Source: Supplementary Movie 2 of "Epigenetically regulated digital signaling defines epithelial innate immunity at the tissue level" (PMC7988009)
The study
The authors use live imaging of single cells in epithelial monolayers to ask how epithelial tissues measure innate immune signals that act through the transcription factor NF-κB.

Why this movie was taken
It belongs to a screen of ligands for different receptors. The cells are a clonal reporter line of MCF10A, a human mammary epithelial line, grown as a monolayer. Shown in grey is Venus-PEST, a fluorescent protein driven by a synthetic promoter with seven NF-κB binding sites; brightness reports NF-κB-dependent gene expression. The line also carries p65-mRuby and H2B-iRFP, not shown here. Six labelled panels, in three rows from left to right: media (no ligand) and Pam3CSK4 (TLR1/2, 1 µg/ml); flagellin (TLR5, given as 100 µg/ml in the movie legend but 1 µg/ml in the matching figure) and IL-1β (IL-1R, 100 ng/ml); poly(I:C) (TLR3, 20 µg/ml) and TNFα (TNFR, 100 ng/ml). Treatment is at time zero. The clock appears to be hours:minutes, 00:00 to 12:18, about 9 min per frame. Scale bar 50 µm.

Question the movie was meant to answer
Does reporter expression change after each treatment, when, how strongly, and how is it distributed among the cells of each monolayer?

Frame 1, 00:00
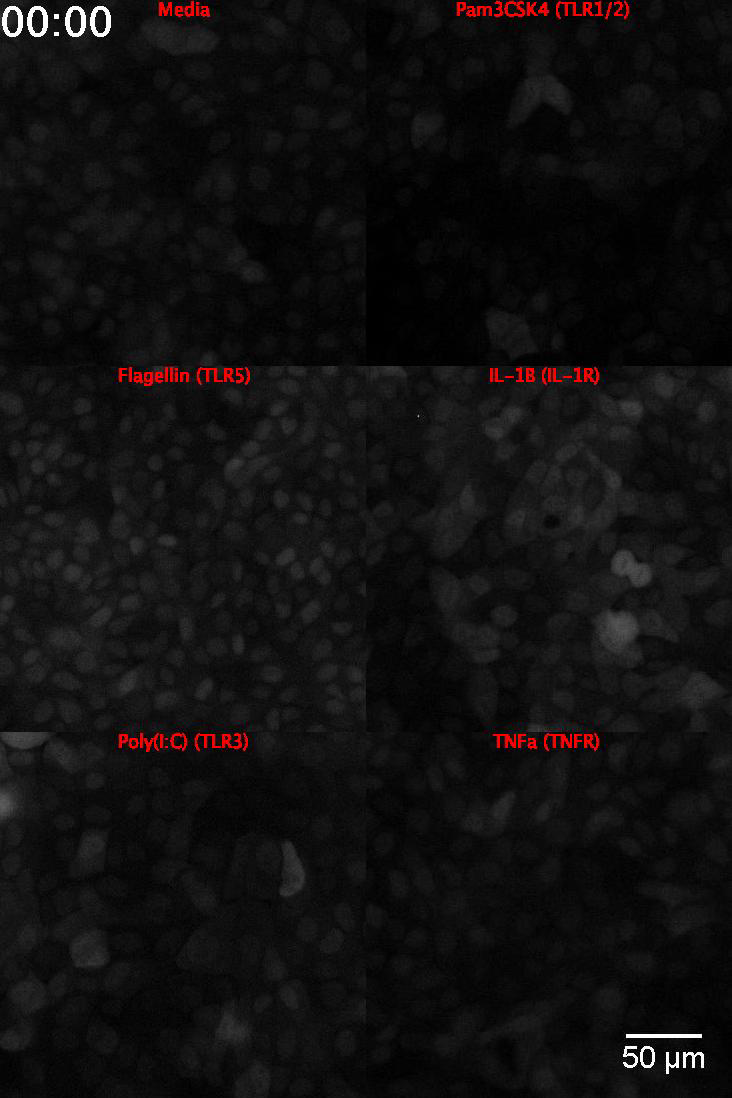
These mammary epithelial cells form a sheet in which each cell can sense danger through its own receptors. In general, TLR1/2, TLR5 and IL-1R signal through MyD88, TLR3 through TRIF, and TNFR through TRADD and RIPK1. The routes converge on the IKK kinase, which marks IκB for destruction and frees p65-containing NF-κB to enter the nucleus. There it can drive Venus-PEST, whose PEST tag speeds its degradation, so brightness reflects recent synthesis minus loss. Transcription, translation and Venus maturation make it lag p65 entry. The experiment asks which receptors this epithelium can use, and whether all cells or only some respond.

At time zero the monolayers are at rest, with low reporter in nearly every cell, often slightly stronger over the nucleus. Basal expression is already uneven: isolated brighter cells sit among dim neighbours in the Pam3CSK4 and poly(I:C) fields, although the line is clonal. The flagellin and IL-1β fields both start about 1.7 times as bright on average as media, too early for newly made Venus to be the cause, so each field is best judged against its own baseline. They differ in spread: the flagellin field is crowded and even, whereas the IL-1β field mixes dark patches with the brightest resting cells. Those include a touching, rounded pair, possibly recent daughters; rounding alone could raise their signal by thickening the cell.

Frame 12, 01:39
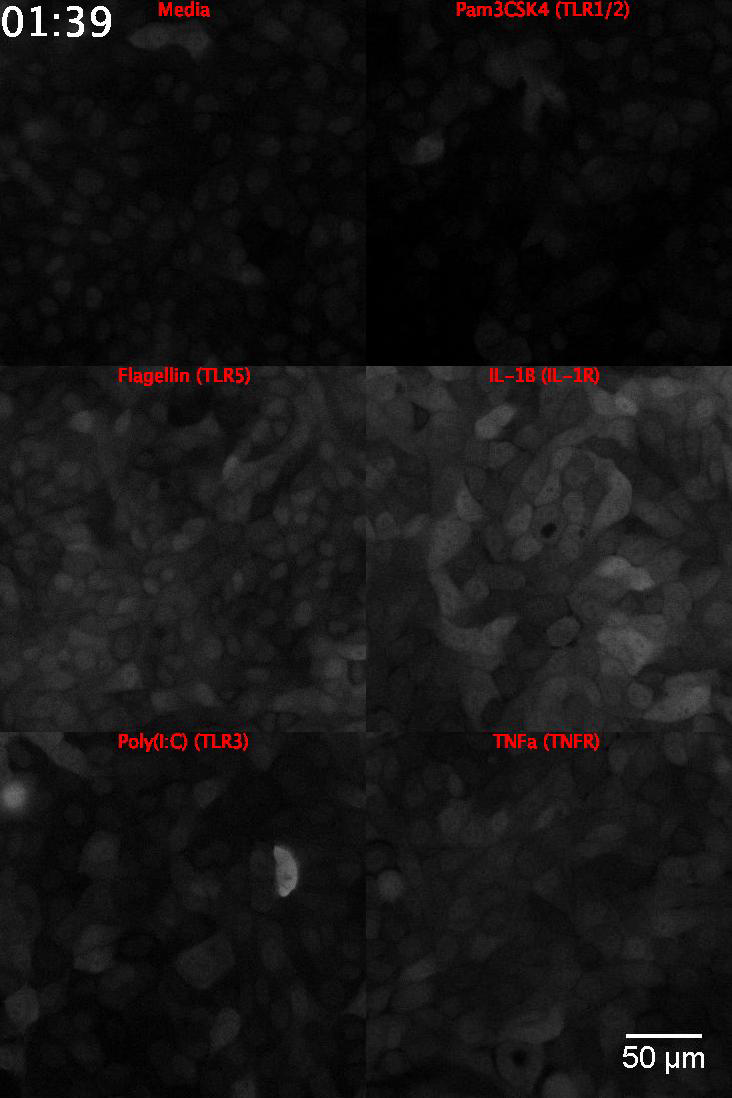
The IL-1β and TNFα monolayers are now making Venus across most of their cells. Both start to rise by about 00:45–00:54 and have doubled from their low point by 01:30, a lag that fits transcription, translation and Venus maturation following p65 entry; in the companion TNFα movie of this line, p65 is already nuclear in nearly all cells in the first frame after dosing. TNFα cells therefore respond as early as IL-1β cells and differ only in reaching a lower level. In the IL-1β field dim cells rise alongside bright ones, so most cells appear to have a working IL-1R–MyD88 route, with unequal output partly inherited from their different baselines. Flagellin cells follow about 15 minutes later, Venus now filling cell bodies where earlier it showed mostly in nuclei. TLR5 and TNFR therefore probably signal here too.

Media and most Pam3CSK4 cells stay dim, so handling alone does not explain the rise. Every field, media included, dims over the first 20 minutes, probably an imaging or handling effect. In poly(I:C), one already bright, crescent-shaped cell intensifies while its neighbours barely change; this could be a rare responder, a basal fluctuation or a thickening cell.

The rounded pair under IL-1β flattened and dimmed before the main rise, supporting recent division and a thickness effect.

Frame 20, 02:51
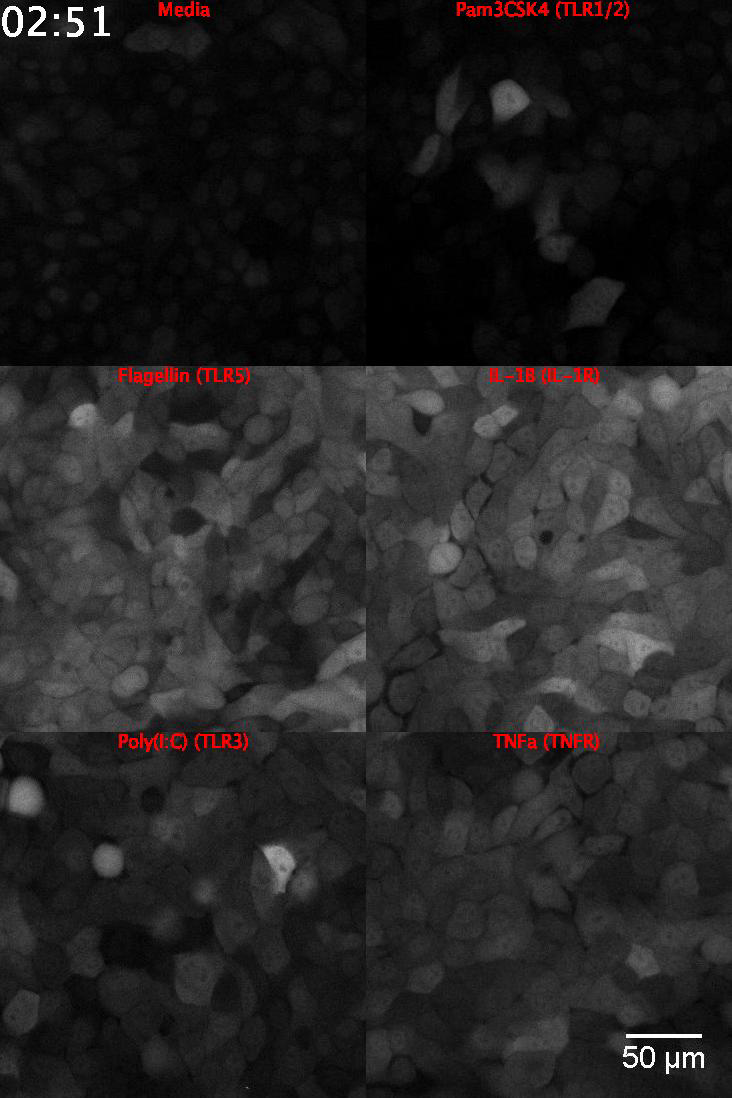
The Pam3CSK4 monolayer is responding through a minority of its cells. From about 02:06, roughly ten make Venus and keep brightening, while the cells touching them stay near baseline. Some responders were already brighter at rest, but the polygonal one low in the field was barely visible. Because IL-1β, which also uses MyD88, activates nearly the whole sheet, the bottleneck is probably upstream, perhaps uneven TLR1/2 or co-receptor levels, or uneven access of ligand to them. The responders' loose grouping might reflect shared ancestry; the dark neighbours argue against strong relay so far.

Poly(I:C) cells now switch on too, an hour or so after IL-1β and TNFα cells: the sheet begins to rise at about 02:00 and has doubled since 01:39, unevenly from cell to cell. TLR3 senses its ligand inside acidified endosomes (PMC6938500), so uptake probably adds to the delay. The crescent-shaped cell spreads yet stays bright, weakening the thickness explanation; the bright round cells remain ambiguous, since mitotic or dying cells also round up.

Flagellin cells brighten steadily across most of the sheet, approaching the IL-1β field, though dim cells remain among them. IL-1β cells still gain Venus, at a slightly lower rate than flagellin cells, and TNFα cells rise rather evenly, by about 80% since 01:39. Media cells do not rise.

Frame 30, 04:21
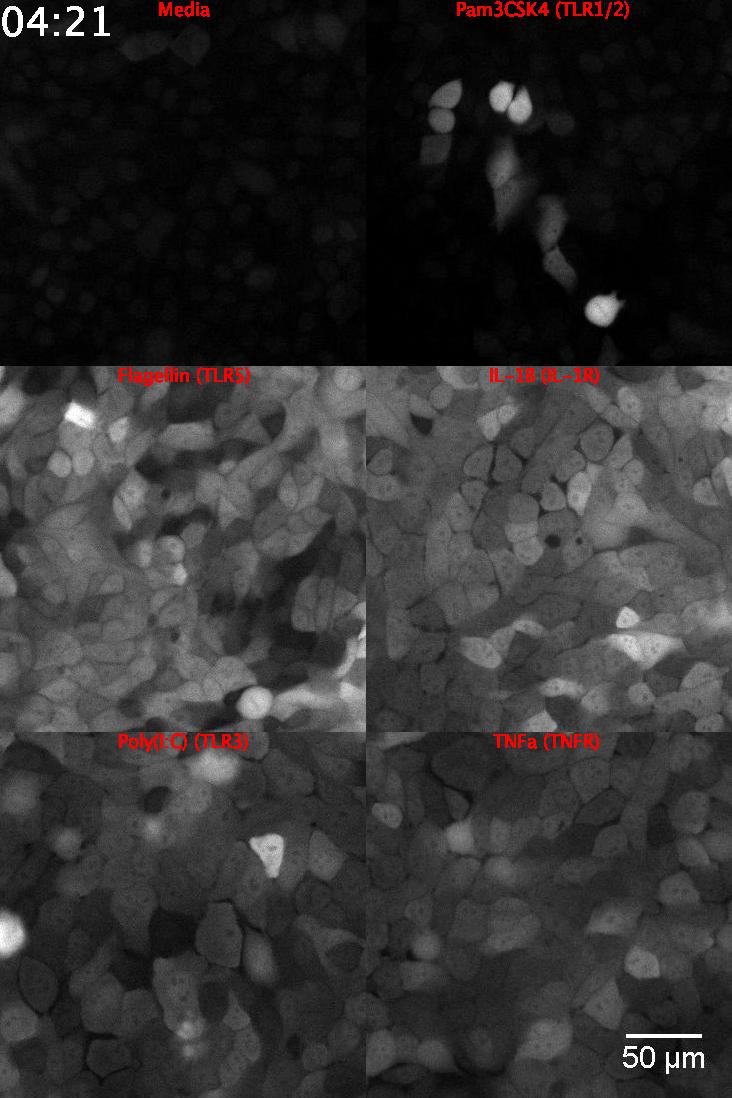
The Pam3CSK4 responders are dividing while they express the reporter, so their number grows by inheritance more than by recruitment. Two of them round up by about 03:54–04:03 and are each two bright daughters by 04:21, while the low polygonal cell has just rounded, probably entering mitosis. Sisters share the existing Venus and probably the signalling proteins too, which would build the kind of related clusters guessed at earlier. Surrounding cells stay dark, further weakening relay. Some of the brightness peak reflects rounding.

All four broadly responding sheets are still accumulating Venus. Flagellin cells gain over 40% in these 90 minutes and now match the IL-1β sheet, though dark cells persist among them; one bright cell here divides by 04:12. IL-1β cells gain almost 30%, at a slower pace than before but not yet level, so synthesis still outruns PEST-driven loss. Feedback through IκBα and A20 could account for the slowing.

Poly(I:C) cells climb fastest relative to their start, by about two thirds, and close on the TNFα sheet, which gains about a third; cells within both grow more different. Media cells stay dim. One round poly(I:C) cell split into two dimmer cells by 03:00, so it was mitotic, not dying.

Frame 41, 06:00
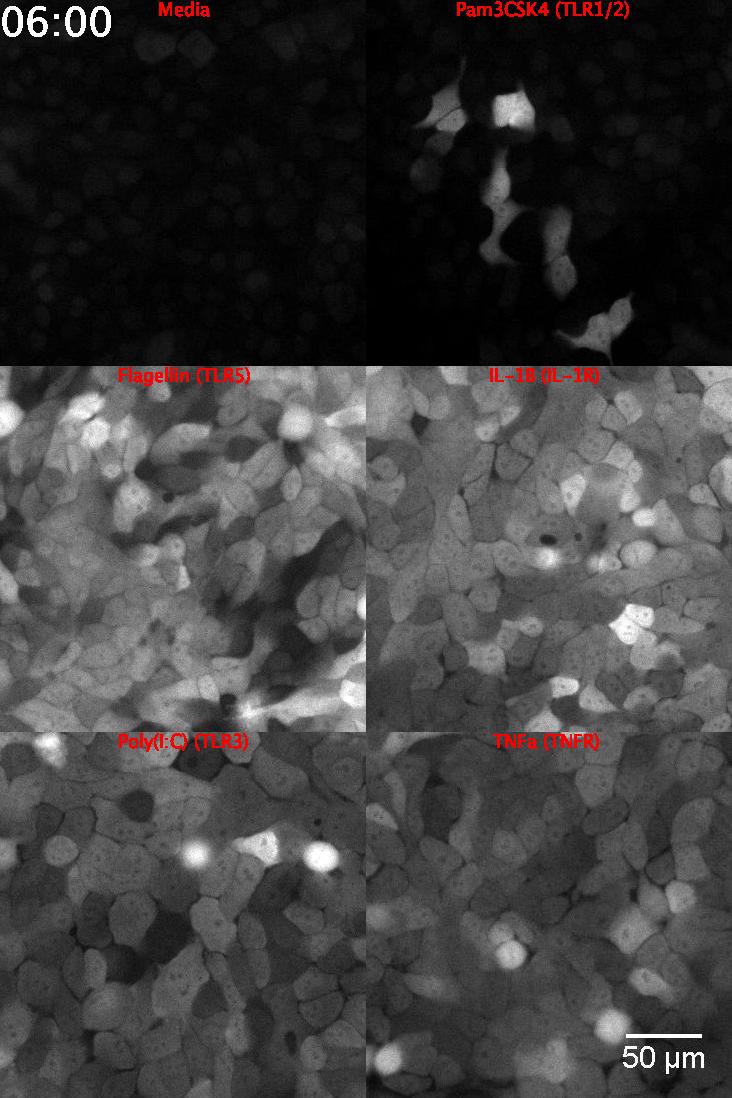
The Pam3CSK4 response stays confined to its lineages: the low polygonal cell has split by 04:39, confirming mitosis, and its daughters and the earlier ones respread into angular epithelial shapes while staying bright. Their signal therefore reflects Venus content more than rounding. A weaker member of the left group also rounds and brightens at about 04:57 and is two dimmer, roundish cells by 05:15, so its dimming follows division rather than a switched-off response. No dark neighbour joins.

Flagellin, IL-1β, TNFα and poly(I:C) sheets all keep gaining Venus, by about a quarter in the first two, a third in TNFα and 40% in poly(I:C), which now equals TNFα. A small part of this is a brightness step shared by every field at 04:30–04:39, but media cells end no brighter, so synthesis still exceeds loss. Dark flagellin cells persist at about a third of the typical level, so uneven sensing or output is not simply delay.

A bright IL-1β cell rounds and divides at about 04:48–05:15. The brightest flagellin cell rounds and appears to divide, while another round one brightens, turns ragged and collapses by 05:06 beside a dark gap, probably dying. In poly(I:C), two cells flanking the steady bright responder round up and brighten sharply; shrinkage or mitosis could concentrate Venus, so I would not yet call this induction. A grainy cell at the upper edge may be dying; TLR3–TRIF can trigger apoptosis in other cells. Media cells stay dim.

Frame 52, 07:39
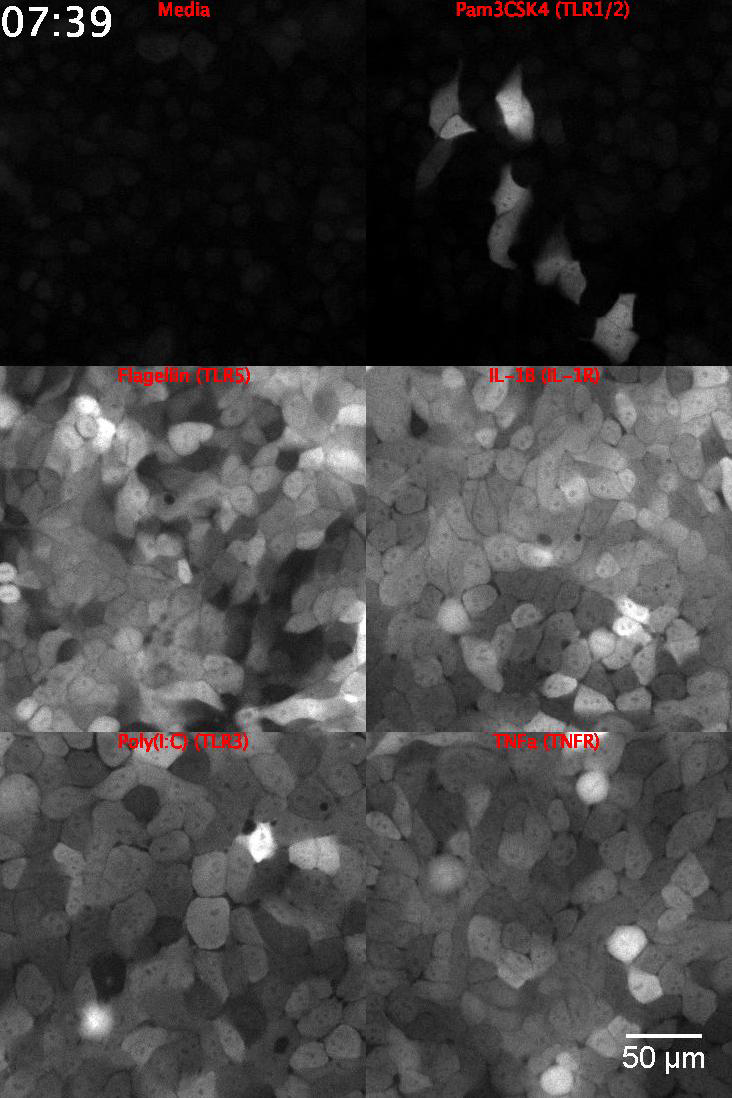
The poly(I:C) monolayer is dividing more than it is newly inducing. By 06:18 the round cell on one side of the steady bright responder has split into two daughters, which flatten side by side and dim. The other fades into what look like two faint bodies, so it probably divided too. Rounding therefore explains much of their earlier flash, though the clear daughters still hold more Venus than their neighbours. The bright responder itself contracts and brightens, so concentration may add to synthesis. A speckled, ragged cell appears by 06:54 and condenses into a compact bright body, suggesting death; one such cell cannot tie it to TLR3.

The Pam3CSK4 responders shift and reshape but recruit no neighbour over another 100 minutes. As a group they hold their Venus level, so synthesis must still be balancing PEST-driven loss in them.

Flagellin and IL-1β sheets are now near plateau, with dark flagellin cells persisting, while TNFα cells still gain about 10%. The sheets therefore do not reach balance together: the TNFα response rises for longer. Flagellin cells also keep dividing, leaving a new daughter pair at the left edge. Media cells stay dim.

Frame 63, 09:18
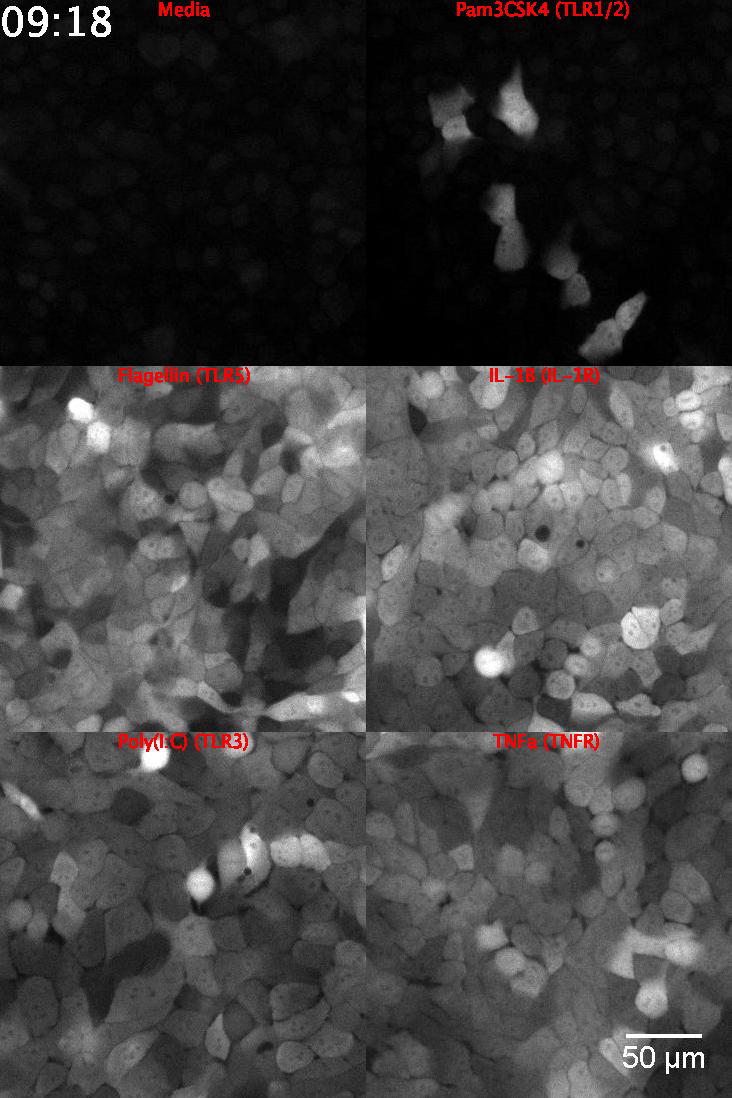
The responding sheets are parting ways: flagellin cells have begun to lose reporter, while IL-1β and poly(I:C) cells hold level and TNFα cells still gain slightly. The flagellin sheet falls by about 8%, including the bright group at the right edge. Since the other responding fields do not fall with it, this is probably real loss, with synthesis now below PEST-dependent degradation through IκBα and A20 feedback or ligand depletion. Pam3CSK4 responders keep nearly the same level, and even the weak left daughters remain several-fold above the dark cells. No dark neighbour switches on. The low Pam3CSK4 pair now shows as two elongated cells; I see no rounding first, so these are probably the earlier sisters separating.

In TNFα, a bright round cell splits by 08:06 and its daughters spread and dim by 08:42 but stay much brighter than their neighbours, so division passes on a high Venus content; other cells also round, flash and dim. IL-1β cells round and divide too, so these flashes mark mitosis more than new induction.

In poly(I:C), the bright responder stretches out again yet stays bright, so contraction was only part of its signal. The presumed dying cell fades by 09:00, consistent with leakage or extrusion from the sheet. Media cells stay dim.

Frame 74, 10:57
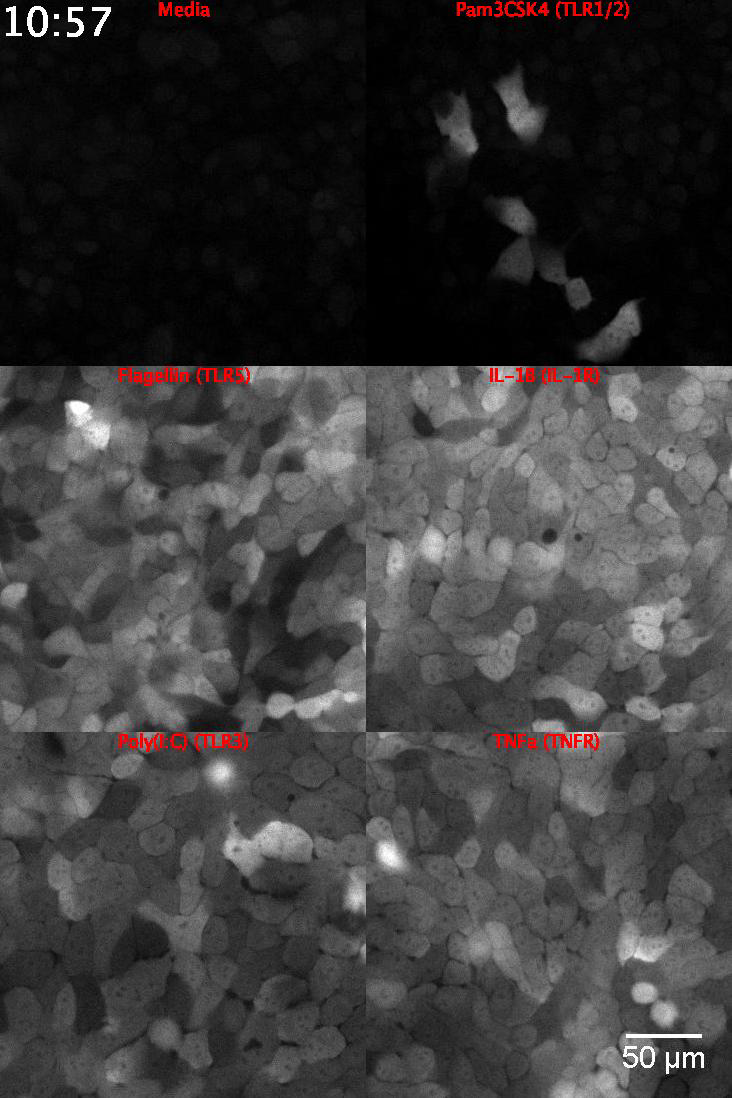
The monolayers keep proliferating, and dividing cells pass their reporter to their daughters. The bright round cell beside the poly(I:C) responder splits by 09:36, and its daughters flatten and dim to near their neighbours' level within about 20 minutes, so its flash came mostly from mitotic thickening. IL-1β and TNFα cells do the same. In flagellin, a bright cell beside the dark patch rounds by 10:21 and has divided by 10:39.

Every field now dims, media included, so part of the loss is probably imaging rather than falling NF-κB output. Flagellin cells and Pam3CSK4 responders lose most, about an eighth, against 3–6% for IL-1β, TNFα and poly(I:C) cells; faster reporter loss in the first two is likely, though media cells dim by as large a fraction. Dark flagellin cells never catch up. Pam3CSK4 responders rearrange their contacts, still without recruiting a neighbour. After almost 11 hours, any secreted relay signal is evidently too weak to switch on visible reporter in the cells around them.

Not every flash is mitosis: a TNFα cell at the left edge turns mottled at 09:45 and by 10:12 is a compact, blurred body that stays bright without dividing, probably dying and leaving the sheet. A grainy poly(I:C) cell condenses into a similar body between 09:54 and 10:21, so neither ligand is singled out.

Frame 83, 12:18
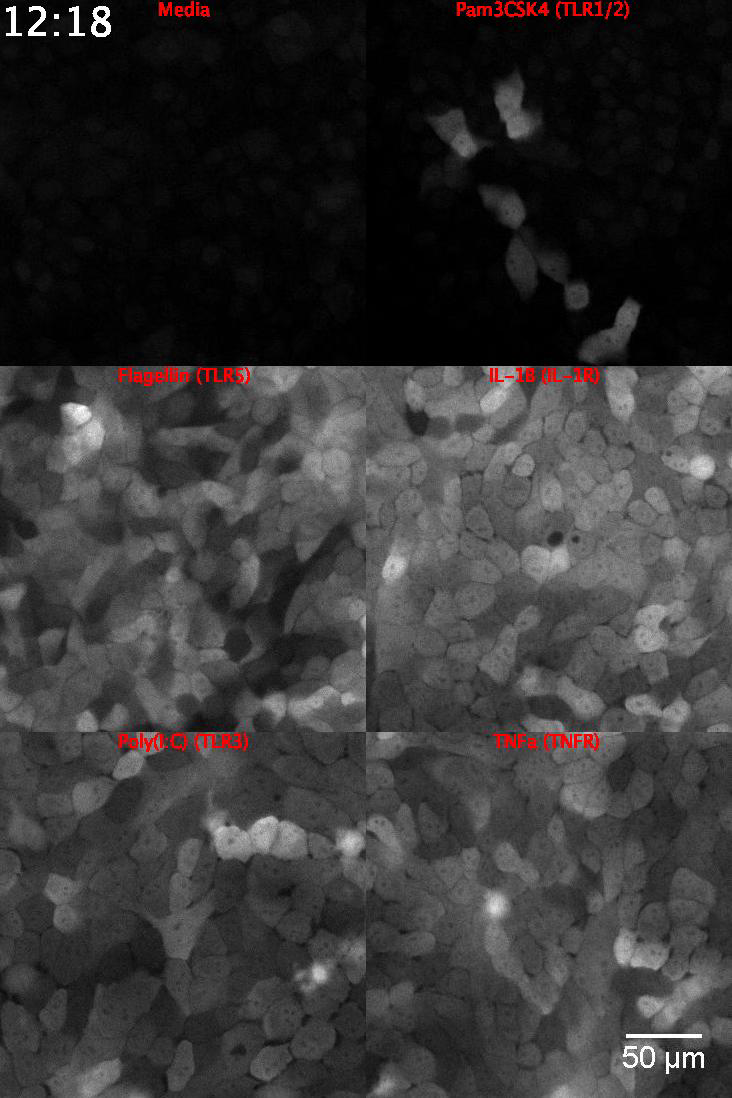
The monolayers are now turning over cells more visibly than they change reporter output. In poly(I:C), a cell breaks into bright fragments by 11:15–11:24 and condenses into a ragged body, probably by apoptosis; a second, beside the bright responders, looks similarly ragged by 12:18. In TNFα, a cell shrinks to a compact bright point from 11:24 without dividing, probably dying and being squeezed out. TLR3 and TNFR can both activate caspase-8 in other cells, but dying cells in the dim media sheet would be hard to see.

A modestly expressing IL-1β cell near the upper edge, 10–15% below the typical level, rounds from about 11:15 and is two similarly dim daughters by 12:00. It barely changes brightness on rounding, so not every mitosis flashes, and its daughters keep its level. The truly dark cell beside it, at about 40% of the typical level, does not divide.

All fields, media included, dim by roughly a tenth, so this cannot be read simply as falling NF-κB output. No dark Pam3CSK4 neighbour has lit in 12 hours. Across ligands, IL-1R, TLR5 and TNFR drive early, broad responses, TLR3 a later but also broad one close to the TNFα level, and TLR1/2 a sparse but strong one.

